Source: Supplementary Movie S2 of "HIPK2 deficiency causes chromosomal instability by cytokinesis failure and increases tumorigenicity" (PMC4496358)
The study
The authors transform Hipk2+/+ and Hipk2-/- mouse embryo fibroblasts with the oncogenes E1A and Harvey-Ras, film them dividing, and examine their chromosome number and tumour-forming ability.

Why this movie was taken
It is one of three movies of asynchronous cells used to compare cell division in the two genotypes. If it is Movie S2, the cells are E1A/Ras Hipk2-/- (Movie S1 would be Hipk2+/+). It is a single transmitted-light view (differential interference contrast, 40x objective) with no fluorescent marker. Cells were kept at 37°C and 5% CO2 and imaged over 24 h; this clip has 42 frames, with a printed clock running from 0.0 to 371.0 min, about 9 min per frame on average. A scale bar is drawn but its length is not given.

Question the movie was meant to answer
How does a cell of this genotype go through division, and how long does cytokinesis take?

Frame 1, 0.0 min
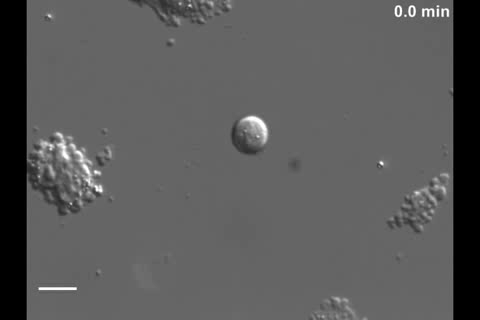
The central fibroblast is round and smooth-edged, with no spread lamella, as expected of a cell that has entered mitosis. A cell that is only weakly attached would look similar, and DIC shows a few granules inside it but no clear metaphase plate, so its stage remains open.

In a normal division, the cell pulls in its adhesions and stiffens its actomyosin cortex, giving the spindle room to align the chromosomes. After anaphase, the spindle positions RhoA activity at the equator, where an actomyosin ring drives the furrow inward until only a midbody bridge joins the daughters. ESCRT-III then cuts the bridge. In other work, HIPK2 acts at this last step by phosphorylating histone H2B and the microtubule-severing enzyme spastin at the midbody; HIPK2-deficient cells finish cytokinesis late or not at all, leaving elongated midbodies and tetraploid cells (PMC6678495). E1A pushes cells into the cycle and Ras sustains growth, so a failed division could be followed by further cycles. The movie tests whether this cell, probably Hipk2-/-, furrows and separates, and how long that takes.

The neighbours are covered in rounded blebs. At least one is flattened and elongated with a forked end, so it is adherent and probably alive, blebbing because contraction lifts its membrane off a weak cortex. The largest is rounded, with a loose fragment beside it, and could be dying, since E1A can sensitise cells to apoptosis (PMC6135794); one still frame cannot tell.

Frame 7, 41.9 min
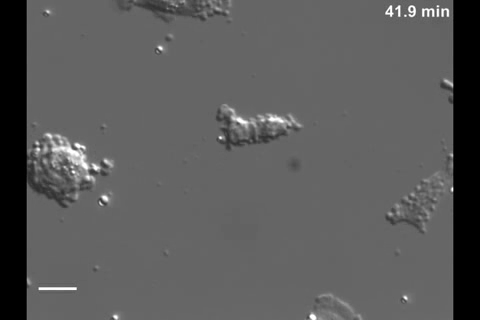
The central fibroblast was indeed mitotic: it has gone through anaphase and furrowed, but its daughters have not clearly separated. It stays round until 7.0 min, then by 13.9 min it elongates and blebs at its poles, probably because the ring's contraction raises pressure that the softer polar cortex vents. By 20.9 min a deep furrow splits it into two similar lobes, so ring assembly and ingression take about 7 to 14 min and look unimpaired.

The lobes move apart, still joined by a blebbing neck at 34.9 min, then at 41.9 min lie in one elongated, flatter outline with a ridged seam across its middle. The seam suggests that re-adhering daughters may be pressed together over an intact bridge, but a furrow that has partly regressed could leave a similar crease; DIC cannot yet decide.

The adherent neighbours stay attached and keep reshaping, and one at the field edge spreads a smooth, lamella-like margin by 41.9 min, which supports live, blebbing cells.

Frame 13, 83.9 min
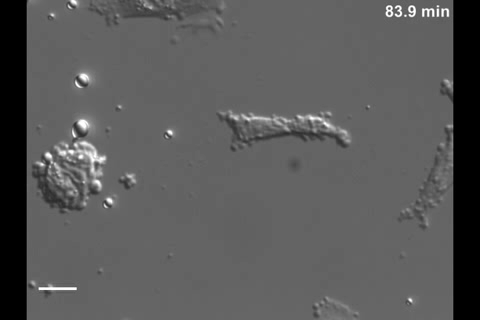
The daughter lobes are spreading and pulling apart without visibly separating, 63 min after the deep furrow. From 41.9 min the pair lengthens by more than half as both ends re-adhere and push outward, as expected when mitotic exit restores adhesion and polarity. At 55.9 to 62.9 min a clear internal edge marks where one lobe ends, and its lower corner juts free past the waist, so the lobes look like two bodies pressed together or overlapping. By 83.9 min the waist is broad, with a nearly continuous concave edge and an oblique mark across it.

The smooth outline could mean a wide cytoplasmic connection after partial furrow regression, but overlapping daughters could hide a thin bridge, and the internal edges fit overlap better. No midbody or nuclei are distinct. Human fibroblasts normally take 2 to 3 h to finish abscission (PMC5823655), so this is not yet evidence of failure.

The large blebbing neighbour stays round and loses contact with a fragment by 55.9 min, so its viability remains uncertain.

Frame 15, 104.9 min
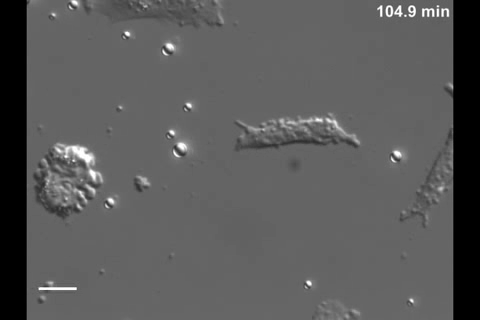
The pair loses its waist, so the two daughter lobes can no longer be told apart by outline. The waist persists at 90.9 min, with the trailing and leading halves both blebbing, but by 104.9 min it has gone and the body is nearly uniform in width, 84 min after the deep furrow. The body also shortens slightly and its forked end draws in, leaving a thin process that is probably a retraction fibre, so contraction now outpulls adhesion at that end.

A regressed furrow with one continuous cortex would look like this, but so would two daughters whose pulling has eased, letting them slide closer and overlap. A lost waist therefore does not separate the two readings, and without visible nuclei I cannot call the cell binucleate.

The large round neighbour keeps remodelling its blebs, so its actomyosin cortex is probably still active. That argues against a long-dead cell, but apoptotic cells bleb actively too. The spread neighbour above it now has a smoother, lamella-like edge.

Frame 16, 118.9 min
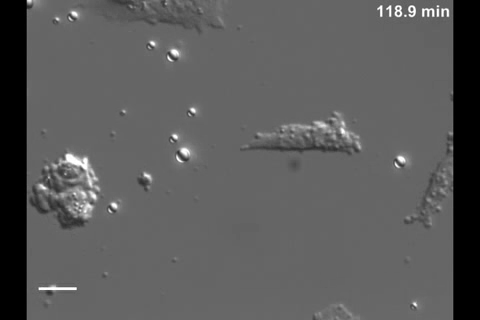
The divided fibroblast becomes strongly asymmetric. The former trailing half has thinned to one tapering tail and its upper prong has been withdrawn, while the bulk of the cytoplasm and a cluster of blebs gather at the opposite end. Contraction in the tail probably drives cytoplasm forward, and pressure detaches weak cortex there. The tail tip hardly moves relative to nearby debris, so this is redistribution around a persisting adhesion rather than migration. About three-fifths of the way from the tail, smoother cytoplasm gives way abruptly to a thicker, blebbing region. This could be the border of one daughter lying against or over the other, or simply the front and rear domains of one polarised cell. No waist returns 98 min after the deep furrow and no nuclei are distinguishable, so both remain possible.

The large rounded neighbour reorganises more: its fringe of small blebs gives way to broad lobes, with a crease between two main masses and an oval, possibly nuclear, outline in the upper one. It could be two adherent cells or one large, lobed cell. Such remodelling implies active contractility, though not long-term viability; no division is evident.

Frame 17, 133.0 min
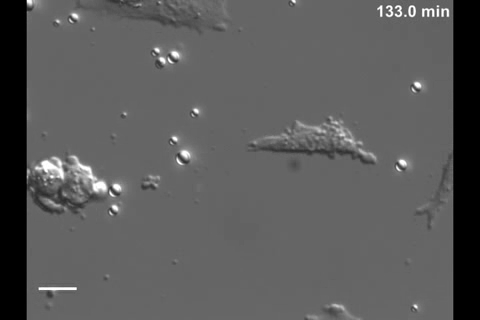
The divided fibroblast shifts a little toward its blebbing end and lengthens, 112 min after the deep furrow. A narrow, blunt-tipped process extends from that end while the tapered tail draws in about half as far, so the tail adhesion is starting to slip or release, probably because actomyosin contraction now outpulls it. The upper margin carries a smooth-edged, pointed flap beside a separate mound of blebs. These could be the margins of two overlapped daughters or two domains of one cell; no continuous boundary runs between them and no nuclei are visible.

The large blebbing neighbour now shows two rounded masses side by side across a deep cleft, with a flatter lobe beneath and a large smooth bleb at one side. This favours two or more adherent cells over one lobed cell. Their change from stacked to side by side suggests that the clump rolled on weak attachments; no division was seen to produce it.

At the field edge, another fibroblast thins sharply and draws in one prong of its forked end while the other stays put, as expected of a tail retracting against its last adhesions.

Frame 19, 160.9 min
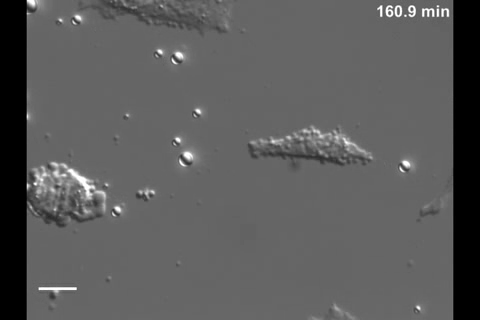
The divided fibroblast draws back and loses its clear front and rear. By 147.0 min its tapered tail has widened into a blunt end with cornered tips, probably a renewed protrusion held by adhesions, while the leading process thins. By 160.9 min that process has drawn back, and blebs cover both ends and the upper margin, suggesting that contractility is no longer focused at one end. The earlier forward shift was therefore a brief fluctuation. No waist has returned 140 min after the deep furrow, and no paired nuclei are visible, so overlapping daughters and a shared cell cannot be told apart here.

The large neighbour withdraws its smooth side bleb and flattens. Its deep cleft becomes a beaded seam at 147.0 min and is indistinct by 160.9 min, when a broad, smooth lobe projects from the side. Adherent cells may be overlapping, or this may be one lobed cell after all, so my preference for several cells is weaker. Its rapid reshaping favours a live, re-adhering cell or cells.

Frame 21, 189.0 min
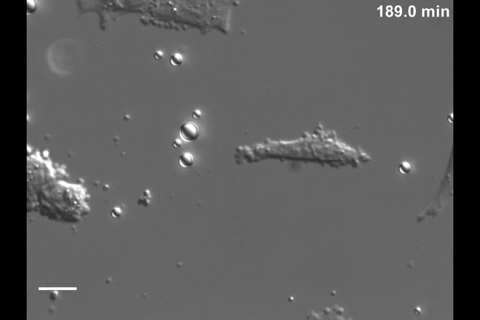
The divided fibroblast is re-extending the end that served as its tail, while its opposite end stays almost in place, so it is elongating rather than migrating. By 174.9 min that end has become a narrow process. By 189.0 min it reaches further and ends in a knob of blebs, leaving the cell about 10% longer than at 160.9 min. Blebs have largely cleared from the arm's upper margin, which is now smooth and concave, as expected of cortex under tension between adhesions; they persist at both ends and in a cluster over the thick region. No waist has returned 168 min after the deep furrow. Extension at one end alone fits either one cell or one daughter pulling while the other stays anchored; paired nuclei remain unresolved.

The large neighbour withdraws its smooth lobe, and by 174.9 min two rounded masses again flank a deep cleft, which becomes a shallower oblique crease by 189.0 min. The cleft's return at 174.9 min restores my preference for adherent cells that intermittently overlap, and again no division accompanies it.

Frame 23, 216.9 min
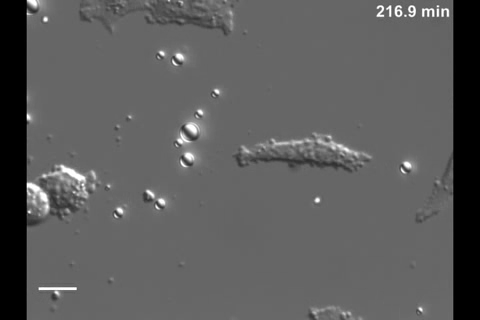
The large neighbour is now resolved as at least two cells, confirming the preference for adherent cells over one lobed cell. By 203.0 min a smoother mass at the field edge is set off from a blebbing, angular one, and by 216.9 min it is a sharp-edged sphere with internal granules, while its partner rounds up but keeps blebbing. The smooth cell may be entering mitosis, when a stiffened, uniform cortex suppresses blebs. Detachment or swelling before death would look similar, and no chromosomes or furrow are visible. Their different surfaces suggest different cortical states.

The divided fibroblast holds its length and position, so its re-extension has paused, probably with adhesions at both tips balancing contraction. Its blebs thin out at 203.0 min and return along the lower margin by 216.9 min, indicating fluctuating rather than fading contractility. The pair still shows no waist 196 min after the deep furrow and no visible nuclei, so whether it is one regressed cell or two overlapped daughters stays open.

At the opposite field edge, the fibroblast with the withdrawn tail broadens that process again, probably by re-spreading.

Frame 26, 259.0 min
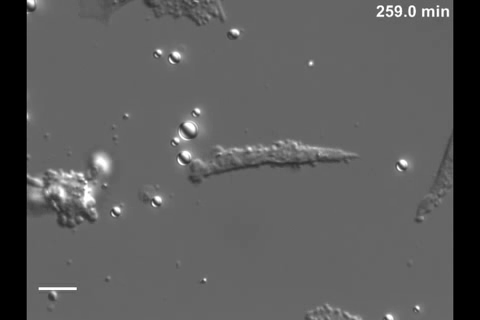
The divided fibroblast stretches toward the end that was its tail and shifts its mass that way. Its blebby tip first narrows to a process and by 244.9 min swells into a smooth, rounded lobe, probably a large bleb or a flattening protrusion, which advances further by 259.0 min. Between 230.9 and 244.9 min the thick cell body shifts toward this front while the opposite end retracts and tapers; that end then stays put while the front keeps advancing. The front gains about four times what the rear gives up, leaving the cell about a quarter longer, so it elongates more than it migrates. One polarised cell could do this, and so could one daughter crawling away from an anchored sibling. The neck behind the lobe is terminal, not a returning waist, and paired nuclei remain unresolved 238 min after the deep furrow.

The smooth, spherical neighbour loses its sharp outline by 230.9 min without a visible furrow, so my suggestion of mitotic entry gains no support; overlap and defocus now obscure it. Its blebbing partner extends a pointed corner by 244.9 min, then blebs over it again, implying weak, transient adhesion.

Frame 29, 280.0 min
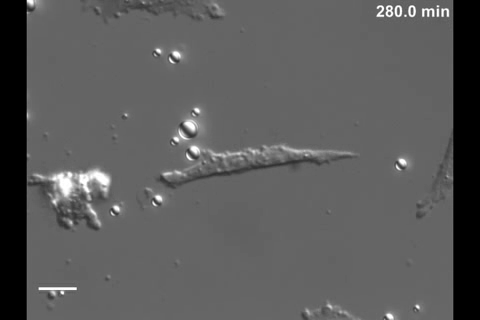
The divided fibroblast is stretching rather than migrating. Its front extends while its rear tip stays put, making the cell about 17% longer. The front is still blebby at 265.9 min, then becomes a smoother, blunt-ended process that advances quickly by 272.9 min and more slowly to 280.0 min. This probably marks a shift from pressure-driven blebbing to actin-driven protrusion with new adhesions, while the rear adhesion resists contraction. Blebs also become sparser over the cell body. From 265.9 min a kink in the upper margin divides a thick, textured part from a smoother, tapering rear arm. No waist returns 259 min after the deep furrow, but the kink could be where two overlapped daughters meet, or the rear shoulder of a single cell; paired nuclei are still not visible.

The large neighbouring cells pile up out of focus. Blunt projections reshape around them while a narrow process toward the field edge persists, suggesting active contractility with limited attachment. No division is visible there. Above them, the spread fibroblast's smooth lamella becomes ragged and blebbed by 280.0 min, probably as its membrane detaches locally from the cortex.

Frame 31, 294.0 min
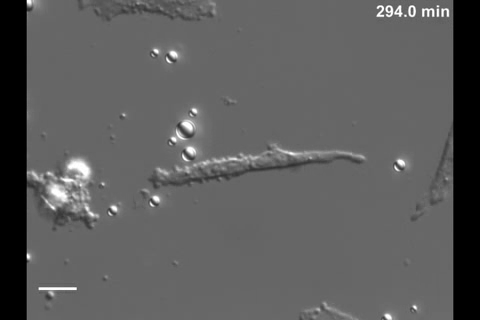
The divided fibroblast is now extending at both ends, so it stretches a further 9% or so without choosing a direction. Its former rear tip holds until 286.9 min, then pushes out as a smooth, blunt, slightly curved process by 294.0 min. The opposing front advances by a similar amount, but blebs cover it again, so the shift to actin-driven protrusion I proposed there was short-lived. Cytoplasm has also filled the narrow neck behind that front, and blebs spread along both margins of the filled region, probably because pressure is detaching its weaker cortex. A pointed hump stands on the upper margin where this blebbing part meets the smooth rear arm. Pulling in opposite directions with such a border between fits two daughters, each crawling its own way, though one cell with two competing fronts could look similar. No waist returns 273 min after the deep furrow and no paired nuclei are visible.

In the large neighbouring clump, a rounded mass lifts out of focus above its blebbing partner, whose gap between two blunt projections fills in. This looks like reshaping of weakly attached cells; no furrow is seen.

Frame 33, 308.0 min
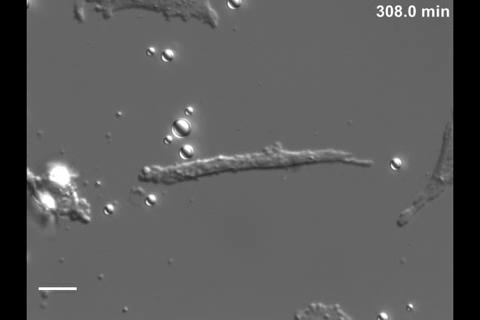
The divided fibroblast keeps extending at both ends, adding about 8% to its length, with the larger gain at its former rear. There the smooth process first splits into short prongs; by 308.0 min one has become a thin spike beside a blunt shoulder, probably because only one gained a firm adhesion. Cytoplasm fills the once-tapering arm behind it, as also happened at the other end. That opposite end rounds into a smooth knob at 301.0 min, then blebs again, so its protrusion still looks pressure-driven. Blebs thin out along the body, probably as stretching tenses the cortex, but cluster on the side hump, which persists between the two filled arms. Apart from that hump the body is nearly uniform in width 287 min after the deep furrow. Daughters pulling apart should eventually expose a waist, but a long overlap would hide it, so a shared cell and overlapped daughters both remain possible; no paired nuclei are visible.

The fibroblast with the withdrawn tail re-extends it as a blunt process, and another at the field edge swaps its pointed margin for a rounded, blebbing one. The clump's rounded masses remain out of focus, without visible division.

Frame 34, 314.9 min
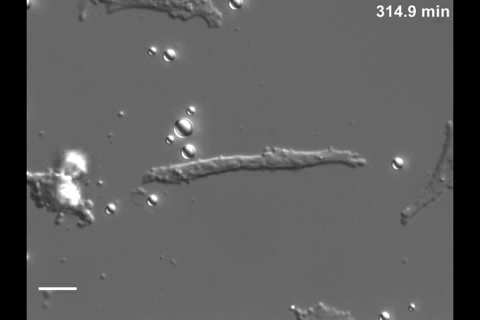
The two halves of the divided fibroblast become visibly different, 294 min after the deep furrow. On one side of the hump the body is slim with a smooth upper margin; at the hump it steps up to a shoulder about 40% wider, where the hump has spread into a low row of blebs. An abrupt step like this, rather than a shallow waist, suggests the edge of one daughter lying over or against the other, though local swelling in one shared cell is not excluded and nuclei remain invisible.

The pair has also stopped stretching and recoils by about 4%, mostly because its former rear draws back. The thin spike there is gone, leaving a blunt end with short prongs, so the firm adhesion I proposed for it at 308.0 min did not hold; contraction probably pulled it free. The opposite tip retracts much less and swaps its blebby knob for a flatter, pointed end, suggesting that local pressure has eased.

In the neighbouring clump, the two out-of-focus masses shift over the blebbing cell, one now perched above its upper margin, while blunt projections form beneath. They were already separate masses, so their narrow contact is not evidence of a furrow; weakly attached cells are probably rolling over one another.

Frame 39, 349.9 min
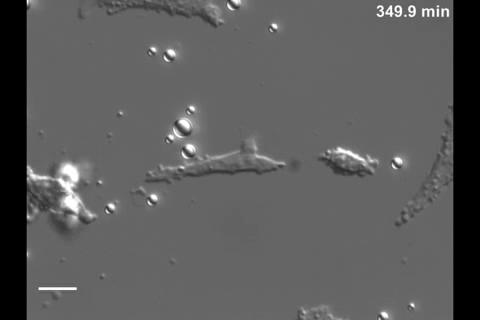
The divided fibroblast comes apart into two bodies, so it does not remain a single binucleate cell. At 321.9 min a tapered line runs inside the outline between the slim half and the blebbing half, as if the end of one body lay over the other. At 328.9 min a smooth neck separates a peak on the slim half from the blebbing shoulder, which has shifted away along the body. By 335.9 min each body ends in a thin process pointing at the other; a fixed smudge in the light path lies where they meet, and no continuous strand can be followed across it. By 342.9 min the gap is clear, 322 min after the deep furrow. The outer tips stay roughly in place while the inner ends withdraw, as expected of two anchored bodies recoiling once their link gives way.

The sliding shoulder and internal line favour overlapped daughters over a late-torn shared cell, but do not exclude the latter. A persistent bridge cut by ESCRT-III, or one ruptured by traction as in fibroblasts stalled in abscission (PMC5823655), would look alike, since DIC shows neither midbody nor nuclei. The delay fits a late cytokinesis defect, but this is one cell of probable genotype.

One body stays long and flat, with an out-of-focus projection lifting from its peak; the other contracts into a thick, blebbing spindle.

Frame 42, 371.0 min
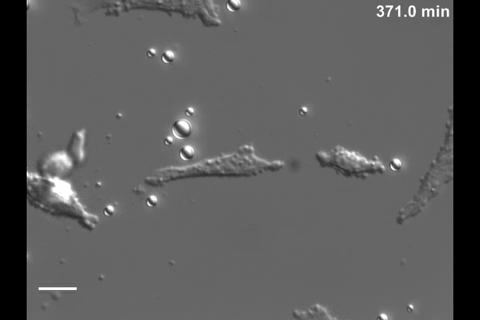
The two bodies stay apart 28 min after the gap opened, so the separation is not a brief loss of contact. Neither drifts back toward the other, and the gap keeps nearly the same width, so the recoil is over. The compact one re-extends at both ends, lengthening by roughly 15%, and stays covered in blebs. The long one keeps both tips in place while its upright projection sinks into a broad, blebbing hump and blebs spread over its body.

Active cortex in both bodies suggests that their membranes sealed and argues against lethal rupture. It does not prove that each has a nucleus, since anucleate fragments can also bleb and move. Furrowing took minutes and visible separation about 322 min, so any defect lies late in cytokinesis, but delayed abscission and traction-driven tearing remain indistinguishable.

In the neighbouring clump, the blebbing cell tapers and its margin smooths, probably through re-adhesion, while the raised mass swaps short knobs for a long, blunt projection; no furrow is visible.

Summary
In a dividing fibroblast, an actomyosin ring furrows the cell. The daughters then re-adhere and normally pull apart on a midbody bridge until ESCRT-III cuts it. Here the round mitotic cell elongated by 13.9 min and was deeply furrowed at 20.9 min, so ring assembly and ingression looked unimpaired. By 41.9 min the daughter lobes lay in one elongated outline with a seam across it. A waist persisted until about 90.9 min, then disappeared by 104.9 min. For the next three hours the pair blebbed, changed shape and shifted its mass one way and then the other. From 216.9 to 308.0 min it lengthened by roughly 70%, with both ends eventually extending, so traction on the middle probably rose. By 314.9 min a step in width set the halves apart, at 335.9 min two tapered processes pointed at each other, and by 342.9 min the bodies had parted. Both still blebbed and changed shape at 371.0 min. Stable binucleation is therefore ruled out. Overlapped daughters that parted late are the better reading, but partial regression followed by tearing remains possible.

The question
The movie answers it partly. The cell furrows within about 14 min (7.0 to 20.9 min) but separates visibly only 315 to 322 min later (335.9 to 342.9 min). In the paper's companion film, probably Hipk2+/+, a cell also furrows within minutes and its daughters stand clearly apart about 50 min later. Here the early step is normal and the late one takes about six times as long. In the third film, probably also Hipk2-/-, a cell furrows into three lobes that merge into one flat cell with at least two nuclear outlines, so true regression looks different from this pair. Whether 322 min measures cytokinesis is unclear: DIC shows no midbody, so the bridge could have been cut earlier under overlapping daughters. The delay fits the late cytokinesis defect reported for HIPK2-deficient cells (PMC6678495), but each film shows one division and its genotype is inferred.

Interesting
1. The joined pair showed no waist for over three hours, yet still parted. In other fibroblasts, binucleated cells move as single units whereas bridged daughters try to move independently (PMC5823655); here both ends finally pulled apart. Overlapped daughters are moderately likely. Photoactivating GFP in one lobe, with membrane and H2B markers, would show whether cytoplasm is continuous.

2. Separation followed strong stretching and left unequal-looking bodies, one long and one compact. Traction may finish what abscission did not: migration forces can rupture the bridge in fibroblasts whose midbody has been lost, especially on stiff matrix (PMC5823655). Low to moderate confidence here, and outline is not volume. Tests are confining cells on micropatterns or soft gels, imaging CHMP4B and nuclei during separation, and measuring daughter volumes.

3. Blebs persisted for hours on the divided cell and its neighbours, well beyond mitosis. In the companion Hipk2+/+ film the daughters bleb too but smooth within about an hour, while some neighbours keep blebbing, so HIPK2 loss is not required for blebbing. Weak membrane-cortex attachment or high contractility, from the oncogenes or culture stress, could explain it. Comparing phospho-ERM levels and the effect of ROCK inhibition across genotypes, with and without E1A/Ras, would help.

